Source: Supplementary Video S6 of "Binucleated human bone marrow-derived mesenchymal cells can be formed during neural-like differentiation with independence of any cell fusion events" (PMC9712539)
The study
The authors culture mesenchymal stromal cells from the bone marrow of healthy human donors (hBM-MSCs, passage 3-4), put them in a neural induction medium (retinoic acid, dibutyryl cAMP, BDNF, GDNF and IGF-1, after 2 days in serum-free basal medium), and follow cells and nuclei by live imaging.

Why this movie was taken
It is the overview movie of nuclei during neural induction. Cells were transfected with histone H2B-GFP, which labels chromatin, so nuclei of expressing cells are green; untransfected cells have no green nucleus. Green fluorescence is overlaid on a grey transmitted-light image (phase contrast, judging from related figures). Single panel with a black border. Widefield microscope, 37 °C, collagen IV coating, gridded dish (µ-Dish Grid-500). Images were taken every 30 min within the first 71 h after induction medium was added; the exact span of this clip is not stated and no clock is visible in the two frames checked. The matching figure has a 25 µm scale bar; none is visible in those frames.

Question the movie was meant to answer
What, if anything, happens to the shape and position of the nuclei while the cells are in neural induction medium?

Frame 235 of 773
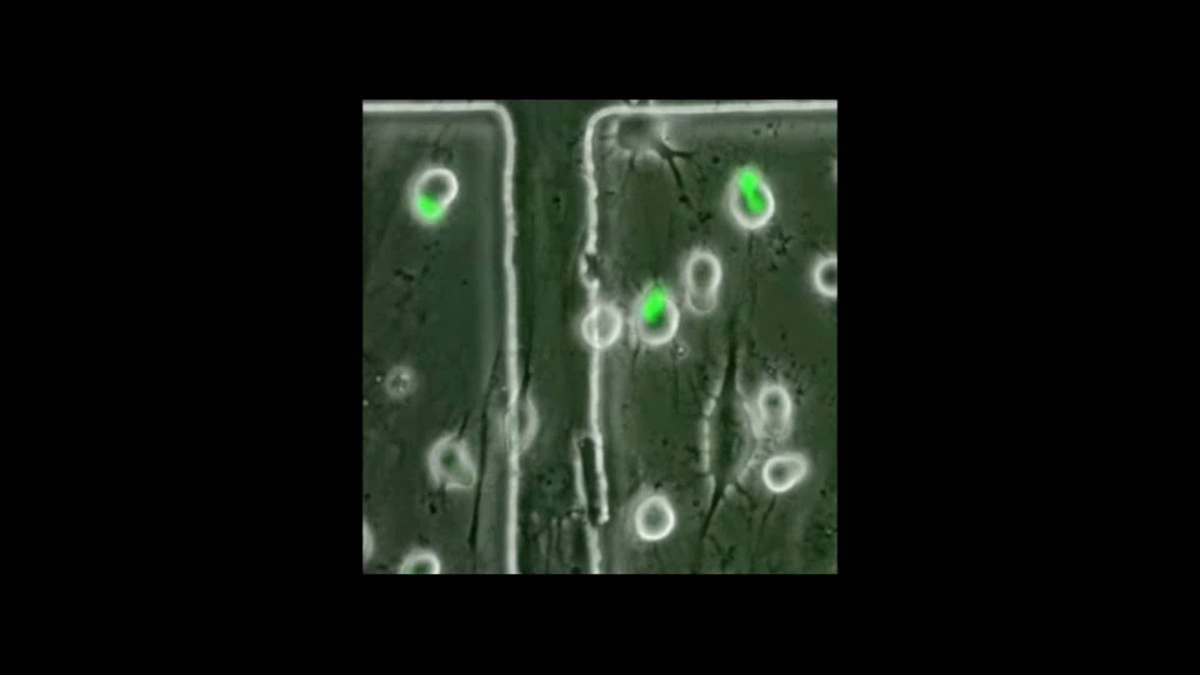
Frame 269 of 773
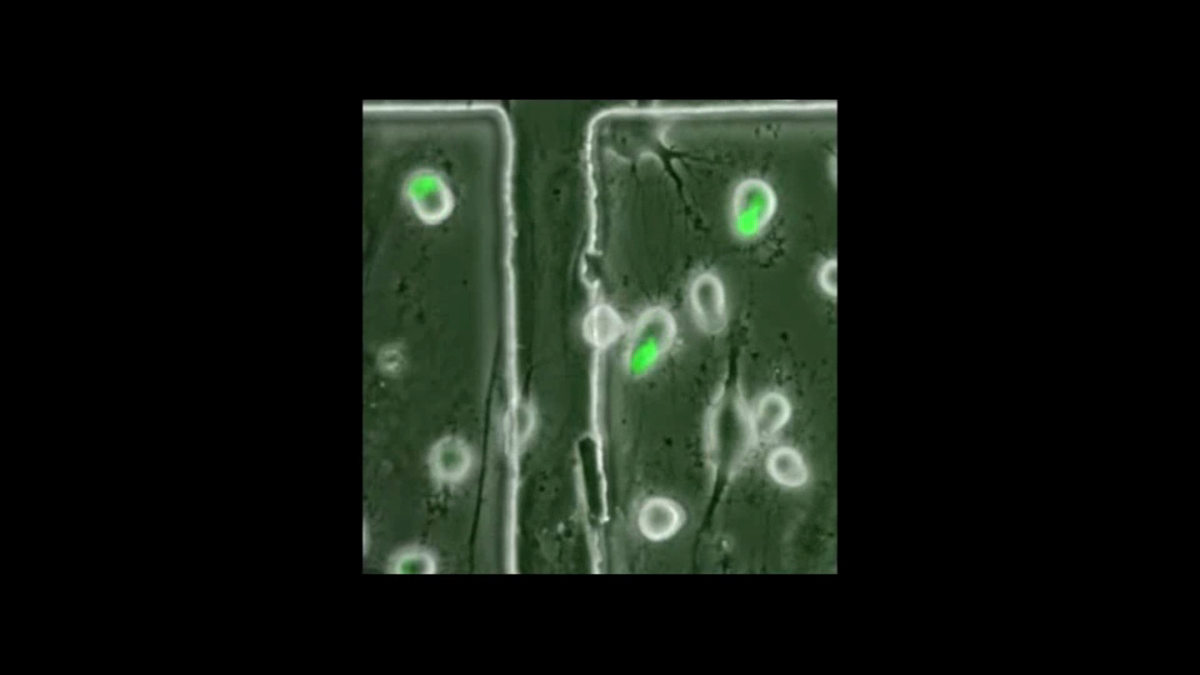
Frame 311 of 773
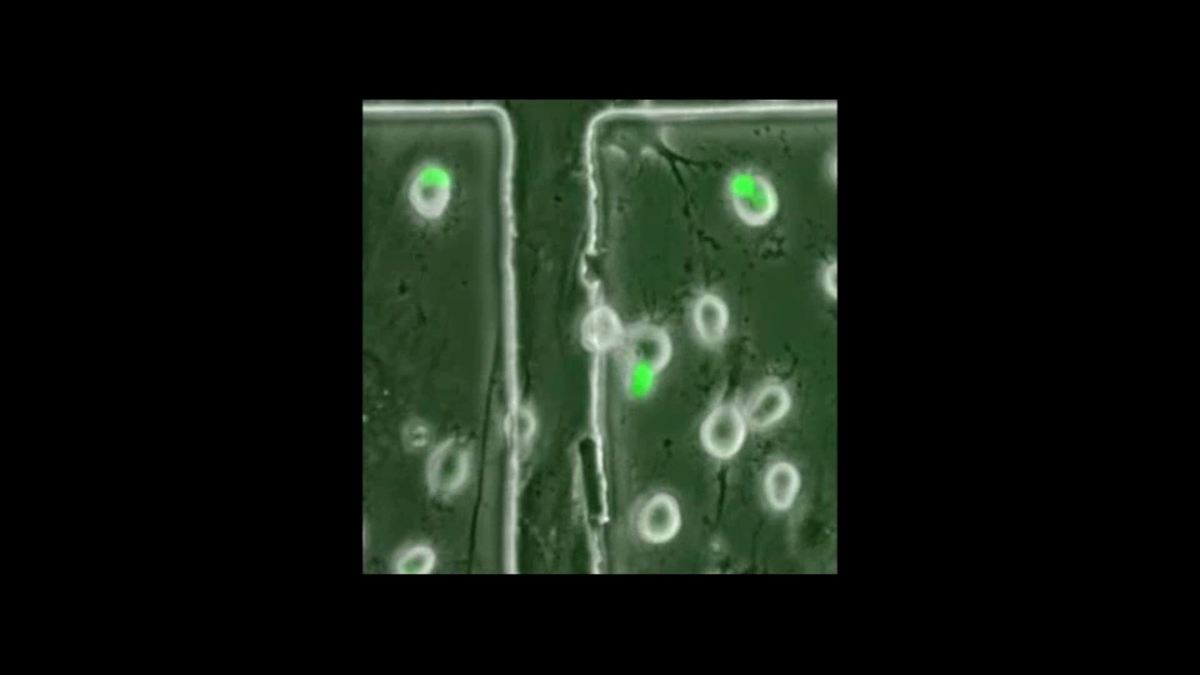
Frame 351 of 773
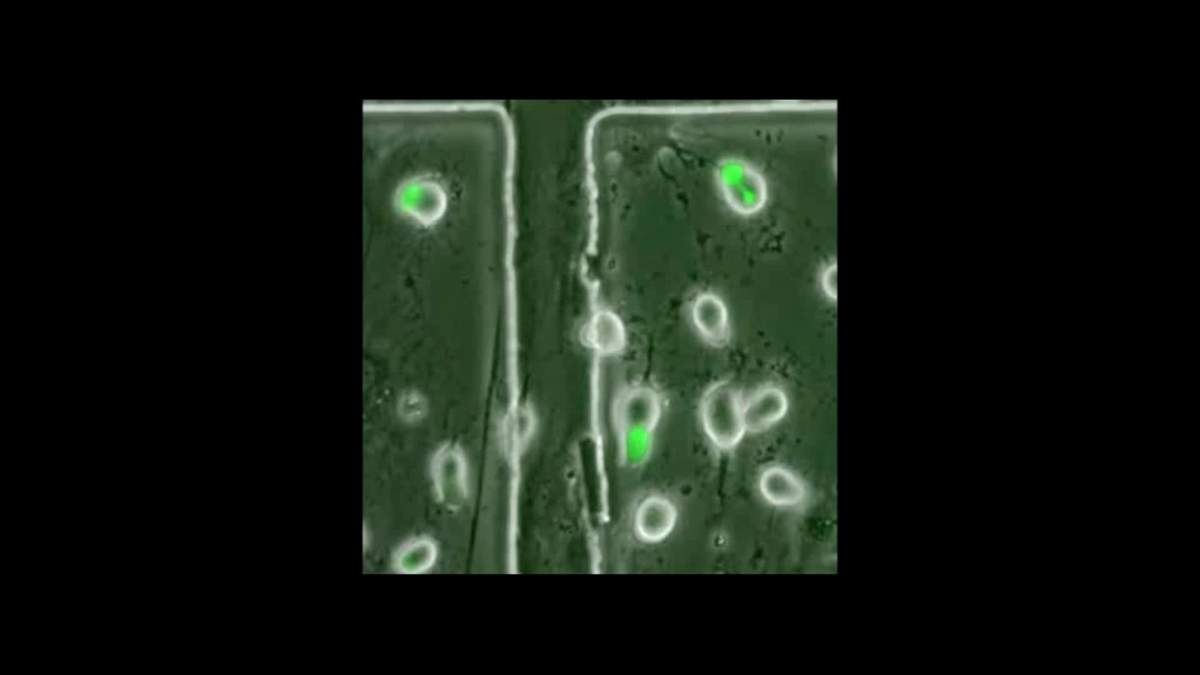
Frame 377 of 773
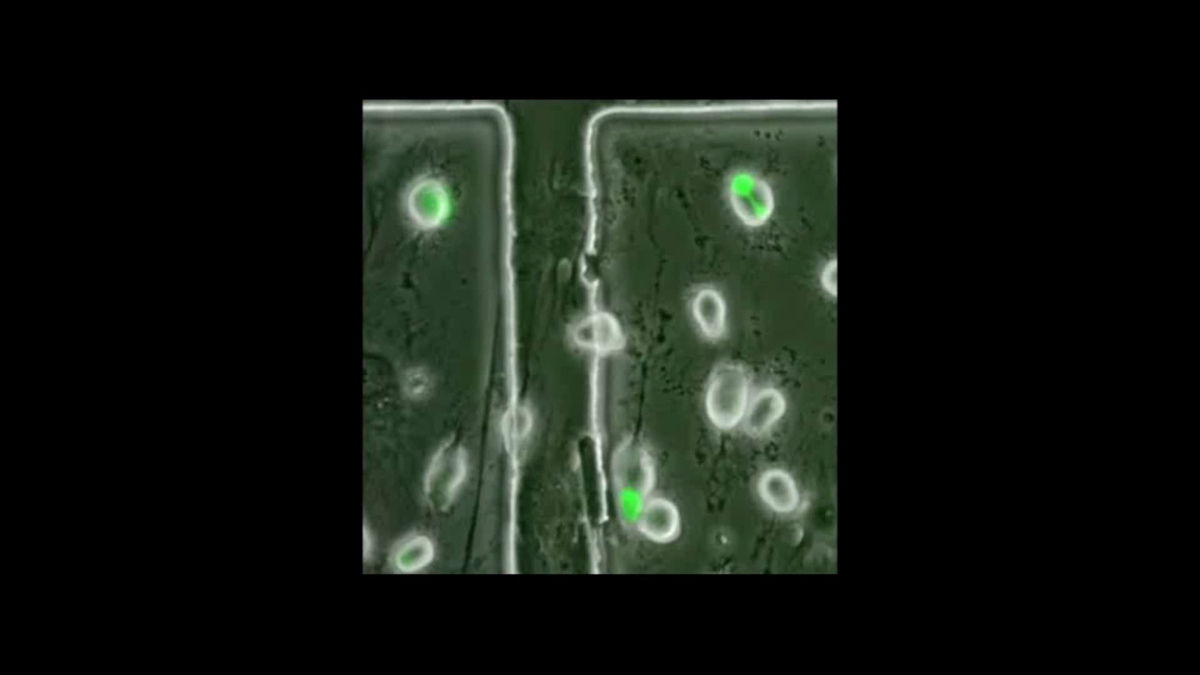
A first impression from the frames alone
A small granule riding on the central cell is a landmark the notes missed, and it argues against in-plane tumbling. Seen: a tiny phase-visible granule sits at the right rim at 235-309. It is still there as the cell travels down (351-375). A similar granule lies at the right or lower-right rim at 507-529, goes back up with the cell by 543-573, and stays just below or lower right through 771. Meanwhile the nucleus is successively upper left, central, low, upper left, bottom, right, lower left and face-on. Inference: a particle that travels with the cell is attached to it or trails it. If the body or whole cortex turned with the nucleus, the granule should change side too, but in the sampled frames it does not. The summary says this cell had no landmark, so tumbling could not be excluded; this weakens tumbling and wholesale cortical flow, and favours internal movement. Limits: the granule was not identified clearly at 397-463, so it may be two particles. After about 573 it may be fixed to the dish rather than the cell.

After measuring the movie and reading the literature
Speck beside cell is a weak rotation marker
Beside one rounded stem cell a small speck, seen in 56 of 72 time points, stays on the same side while the nucleus changes position, but it sits outside the cell, cannot be proved to be one speck throughout, and so is only weak evidence that the cell body is not spinning.

When a rounded stromal cell's nucleus appears on one side and then another, either the nucleus moves inside a still cell or the whole cell turns. The first reader proposed a granule beside the central cell as a landmark that argues against turning.

Two tests the claim needs did not come out in its favour. Identity: an unsupervised linker started on the granule did not reach its later position in 0 of 4 settings. It had no positive control, so this is absence of support. Sixteen of 72 exposures have no pick, and several mid-journey picks are no brighter than rival spots. Attachment: over e65-92 granule and body positions are uncorrelated (r=-0.03, n=27), and from e79 the granule drifts off while the body shows no trend. It also lies more than 8 px beyond the bright phase ring in 54 of 56 exposures. It does not ride on the rim.

What is seen is narrower. In 56 of 72 exposures a granule lies right or lower right of the body (-68 to +35 degrees), while the nucleus visits all four quadrants; the two angles are unrelated (p=0.77). The 41 stronger picks agree (p=0.71). During the long journey its position follows the body's (r=0.98), though only 5 strong picks fall within that journey. Its old site empties as the cell leaves, and the later site was bare beforehand. It was already present by the retracting lower processes at e8.

The best reading, at about even odds, is one particle or membrane remnant outside the cell, dragged along and later left beside it. The tether and cause are untested. Two particles remain quite possible, since a neighbour broke up and a floater passed at e52-54.

For rotation the inference is modest and concerns one cell. A towed mark that is never wound around makes sustained in-plane spinning less likely, but only if it is attached, and attachment is not supported when the nucleus moves most. The upper surface is untested: in Caco-2 cells dorsal beads rotate while fibres near the dish do not (PMC12387757).

Internal nuclear movement is still likely, on other evidence. One S7 cell, by eye, keeps its side processes through about half a nuclear turn. The group's 2024 paper states that repositioning is not due to body rotation, using fixed projections (PMC10848534). The 2022 paper's Figs. 4-8 and the text read do not mark the granule or give a rotation control. What is left as new is small.

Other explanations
1. Granule bound to the rim and reporting a still cortex (the reader's reading), about 10%. For: constant side. Against: outside the ring in 54 of 56 exposures, late drift, no late coupling.
2. Two or more particles, about 35%. For: 16 of 72 exposures without a pick, weak mid-journey contrast, failed unsupervised link, a floater at e52-54 after a neighbour broke up. Against: the old site empties and the late site was bare beforehand.
3. Dish-bound from about e65 whatever its earlier history (can combine with 1 or 2), about 40% for that stretch. For: granule y SD 2.6 px against body 5.8 px over e65-78. Against: 15-20 px creep at e79-92 with a stable dish.
4. Whole-body tumbling carrying nucleus and surface together: about 15%, not excluded by the granule because its attachment is unproved.
5. Stage or compression artefact: rejected, since it appears in independent exposures with a stable dish.

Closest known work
Nearest, opened by keyword passages: PMC10848534 (same group, 2024). Same cells and H2B-GFP imaging; it states that nuclear repositioning is not attributable to cell-body rotation or attempted migration, because projections keep their places in non-migratory cells with tail-less, tailed and lobed nuclei (its Fig. S3, Movies S4-S6). Same: conclusion and landmark logic. Left as new: only a loose particle beside one migrating cell, which is weaker evidence.
PMC12387757 (opened by passages): in isolated Caco-2 cells, beads on the dorsal membrane rotate along with nucleus and cytoplasm, while stress fibres just above the ventral membrane do not move. Same: a surface particle as rotation marker. Differs: cell type and outcome; it shows that a mark near the dish does not report the upper surface.
PMC3972233 (search listing only, a check, not opened): nuclear motility in glioma cells.

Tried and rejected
Unsupervised linking of the granule from e30 to e66 failed in 0 of 4 settings reaching the target; it had no positive control.
Automatic body outlines failed in many exposures before e57, so body centres for e21-64 and e76 were read by hand (about +/-3 px). Granule picks were first made by eye near the cell, which biases them toward it; the position and angle results share that bias.
A dish speck as jitter control failed because the peak hopped between grains.
Automatic nuclear tracking in the S7 lower cell was contaminated by its neighbour; that cell is judged by eye only, and its side processes fade in later panels.
In S8 only dark dish deposits were seen around the cell, not a body-fixed mark.

